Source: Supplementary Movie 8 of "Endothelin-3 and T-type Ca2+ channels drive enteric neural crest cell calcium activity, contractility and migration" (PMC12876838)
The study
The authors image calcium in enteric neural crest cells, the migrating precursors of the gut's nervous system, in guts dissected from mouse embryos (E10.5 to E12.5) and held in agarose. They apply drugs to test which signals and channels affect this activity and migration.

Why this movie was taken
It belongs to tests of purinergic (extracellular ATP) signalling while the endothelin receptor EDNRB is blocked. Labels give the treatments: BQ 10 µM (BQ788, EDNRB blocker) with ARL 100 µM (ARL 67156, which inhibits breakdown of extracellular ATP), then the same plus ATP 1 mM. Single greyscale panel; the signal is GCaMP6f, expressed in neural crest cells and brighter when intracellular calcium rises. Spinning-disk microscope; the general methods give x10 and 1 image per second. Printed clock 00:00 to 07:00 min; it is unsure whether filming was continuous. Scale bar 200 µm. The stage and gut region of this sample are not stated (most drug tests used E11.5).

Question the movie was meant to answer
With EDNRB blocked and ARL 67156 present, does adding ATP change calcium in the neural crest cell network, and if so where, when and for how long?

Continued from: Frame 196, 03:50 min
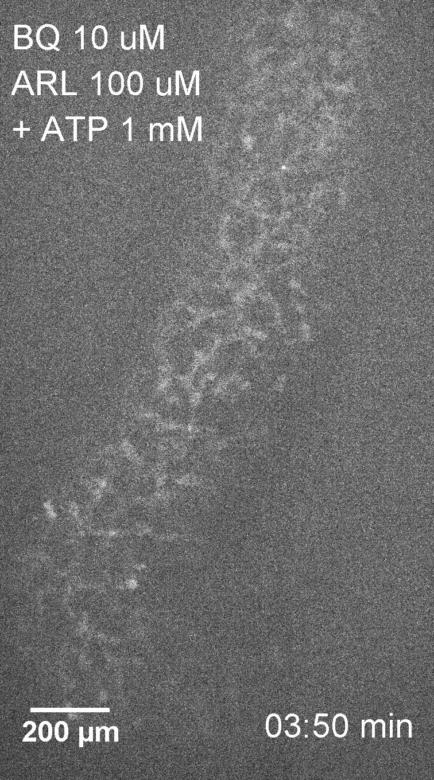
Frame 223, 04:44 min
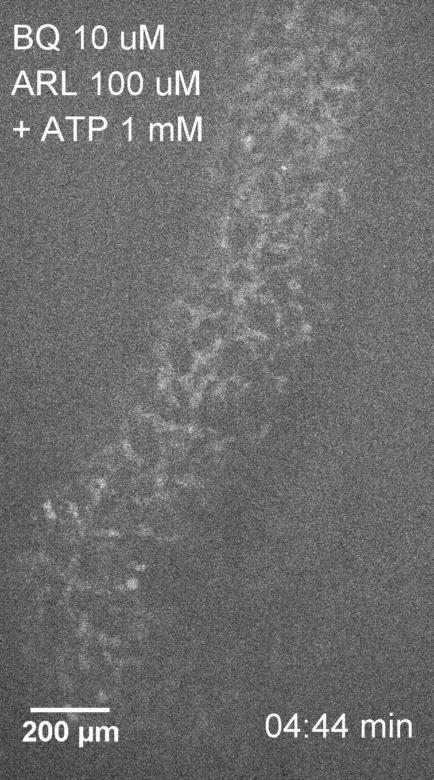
The neural crest network stays quiet at low calcium, with no second response through 04:44, about three minutes after ATP began to act. The steadily bright cluster on the lower outer edge barely varies, and the chains hold their arrangement, so neither cell loss nor a large shape change accompanied the recovery.

No isolated transient as strong as those before ATP stands out, although a few thin stretches near the top of the gut and midway down flicker faintly at about 04:22–04:38, close to noise. The earlier transients lasted from about 6 to 30 s, so similar ones would be caught, though shorter or weaker ones could be missed. The cells may still be refractory, with desensitised P2 receptors or incompletely refilled stores, but baseline events were too few for this silence to prove suppression.

If ATP remains in the bath, its continued presence does not sustain visible calcium activity. Without a measured ATP level or a second dose, refractoriness and loss of the stimulus cannot be separated.

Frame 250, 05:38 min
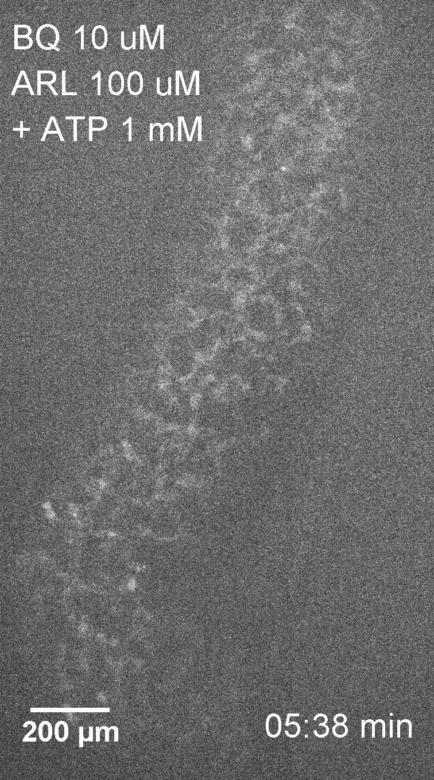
Single-cell calcium activity returns briefly to the neural crest network, although there is still no second network-wide response through 05:38, about four minutes after ATP began to act. Near the top of the gut, on the side away from the first-exposed flank, a short elongated cell brightens from about 04:52, peaks at 05:00–05:06 and fades by about 05:20. It rises more slowly and more weakly than most transients before ATP. Elsewhere the mesh and its few steadily bright cells hardly change.

This event shows that at least some cells can again raise calcium in the presence of the drugs, so the quiet state is not a complete block. In many other cells, emptied stores refill within a few minutes by store-operated entry, which would allow such a recovery. Desensitised P2 receptors, or ATP falling below threshold, could still keep most cells silent, and one event cannot decide between these.

The chains hold their positions, but that says little about migration: enteric neural crest cells typically move only tens of micrometres per hour (PMC4101823), so under a micrometre is expected in this interval.

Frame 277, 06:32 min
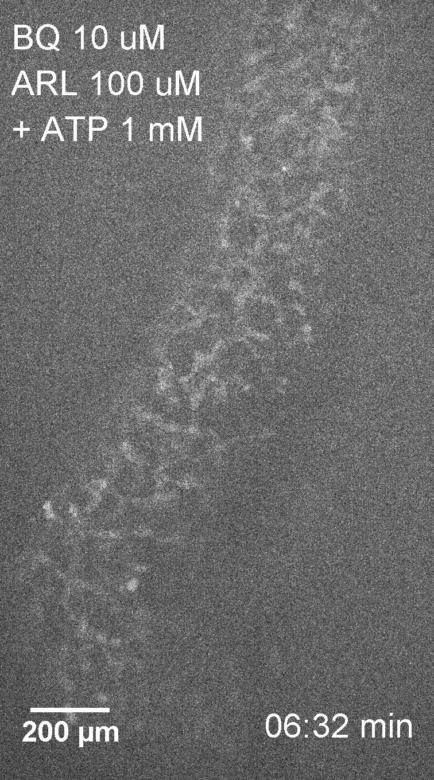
The neural crest network stays at low calcium through 06:32, nearly five minutes after ATP began to act. The arched far-flank chain brightens for a single view at 05:52 and is back to its usual level 2 s later. That may be a very brief, weak calcium rise along linked cells, but one view cannot establish it. Elsewhere no cell clearly starts a new transient.

The sustained return to a dim, stable mesh suggests that pumps and exchangers are holding calcium down and that millimolar ATP did not leave the cells overloaded. This makes lasting P2X7-type entry in most cells unlikely if ATP remains high, but GCaMP6f at this signal level could miss a small residual rise.

The cells therefore gave one network-wide response with EDNRB blocked, so that receptor is probably not required for it. That conclusion relies on BQ788 working fully, which this movie does not test. Separating P2X from P2Y receptors would need selective antagonists or calcium-free medium, and a vehicle addition would test mechanical stimulation.

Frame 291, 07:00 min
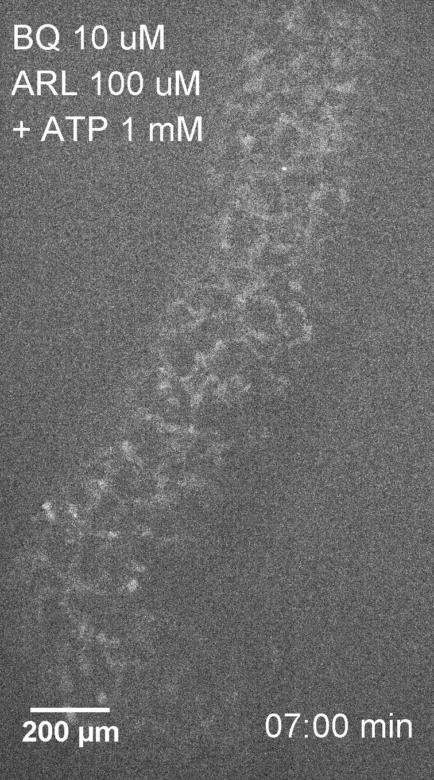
The neural crest network ends the movie at low calcium, with no second network-wide response more than five minutes after ATP began to act. In this last interval no cell stands out, and the dim mesh and its few steady bright cells hold their level.

Spontaneous activity became rarer after the response but did not stop. At least five isolated transients appeared in the 94 s before the ATP response, whereas between about 03:14 and 07:00 only one clear event occurred, the slow rise near the top of the gut around 05:00. Desensitised P2 receptors could explain this if locally released ATP drove the early events; BQ788 itself may also progressively lower activity, as it does over minutes in this study's recording with BQ788 alone. The resting signal ends close to its starting level, so bleaching is unlikely to hide transients, but the counts are small.

With EDNRB blocker and ARL 67156 present, adding ATP therefore evoked one widespread rise, starting at the exposed flank, moving inward and ending after about 90 s. Its receptors, and any mechanical contribution, remain untested here.

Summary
Enteric neural crest cells form a mesh of linked chains along the gut. Extracellular ATP can raise their calcium through P2X channels or P2Y receptors. With BQ788 and ARL 67156 alone, the network stayed near resting calcium and only a few cells, in the lower mesh and upper gut, fired isolated transients (about 00:20 to 01:10). After ATP, neural crest cells on one flank began to respond at 01:38–01:40. By 01:54 that flank and the far lower end were strongly active. Recruitment then moved inward across the gut's width at about 9 µm/s on average, with separate responders on the opposite flank, and by 02:14 much of the network had high calcium. The first-exposed cells dimmed earliest and recovery followed inward, though a few cells showed a second peak. Most cells were declining by 02:56, and the network was quiet by about 03:14. No second network-wide response followed by 07:00; one upper-gut cell fired weakly around 05:00, and the mesh kept its arrangement. Pumps and exchangers probably restored calcium while receptors desensitised, stores emptied or local ATP fell.

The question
Yes: adding ATP evoked one strong, network-wide calcium rise in the neural crest cells despite BQ788. The onset (01:38–01:54) was at the exposed flank. Activation then spread inward and along nearly the whole visible gut (02:14), and decayed from about 02:20 to 03:14. The network response lasted roughly 90 s, and single cells stayed above half of their peak for about 10–35 s, rarely up to nearly a minute. The movie answers where, when and for how long clearly for this one sample, but cause only partly. It has no vehicle addition, no ATP without ARL 67156 and no check that BQ788 blocked EDNRB. Mechanical stimulation and ARL's contribution therefore remain open, as do the receptors involved.

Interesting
First, the flank lit almost together along its length, then activation crossed some 300 µm at a nearly constant 9 µm/s, yet some cells fired before nearer neighbours. This suggests ATP spreading through bath or tissue. Diffusion from one side alone should slow, so entry from other surfaces or local relay may help. In astrocyte cultures, ATP diffusion and gap-junction relay give waves of about 9 and 23 µm/s (PMC5640625), so speed alone cannot decide. I am confident in the pattern and less so in the cause. Adding a tracer dye with ATP, reversing the side of addition and blocking gap junctions would help.

Second, the network responded once, and isolated transients then became rarer: at least five in the 94 s before the response, but only one clear one between 03:14 and 07:00. The absence of a second wave is clear. Suppression of baseline activity is likely here but rests on few events, and BQ788 may itself lower activity with time. A second ATP dose, a store-release test and longer baselines would separate desensitisation, store depletion, ATP loss and slow BQ788 action.

Third, cells differed in duration: the first-exposed edge held high calcium for about 14 s, cells 200–300 µm across for about 25 s, and rounded bodies in the lower mesh until about 02:50. Faster ATP arrival at the edge, different P2 receptors, calcium clearance or maturity could explain this, and out-of-focus light at the edge may add to it. The difference is fairly clear, its meaning a guess. Selective antagonists, calcium-free medium and staining the same cells afterwards would test it.

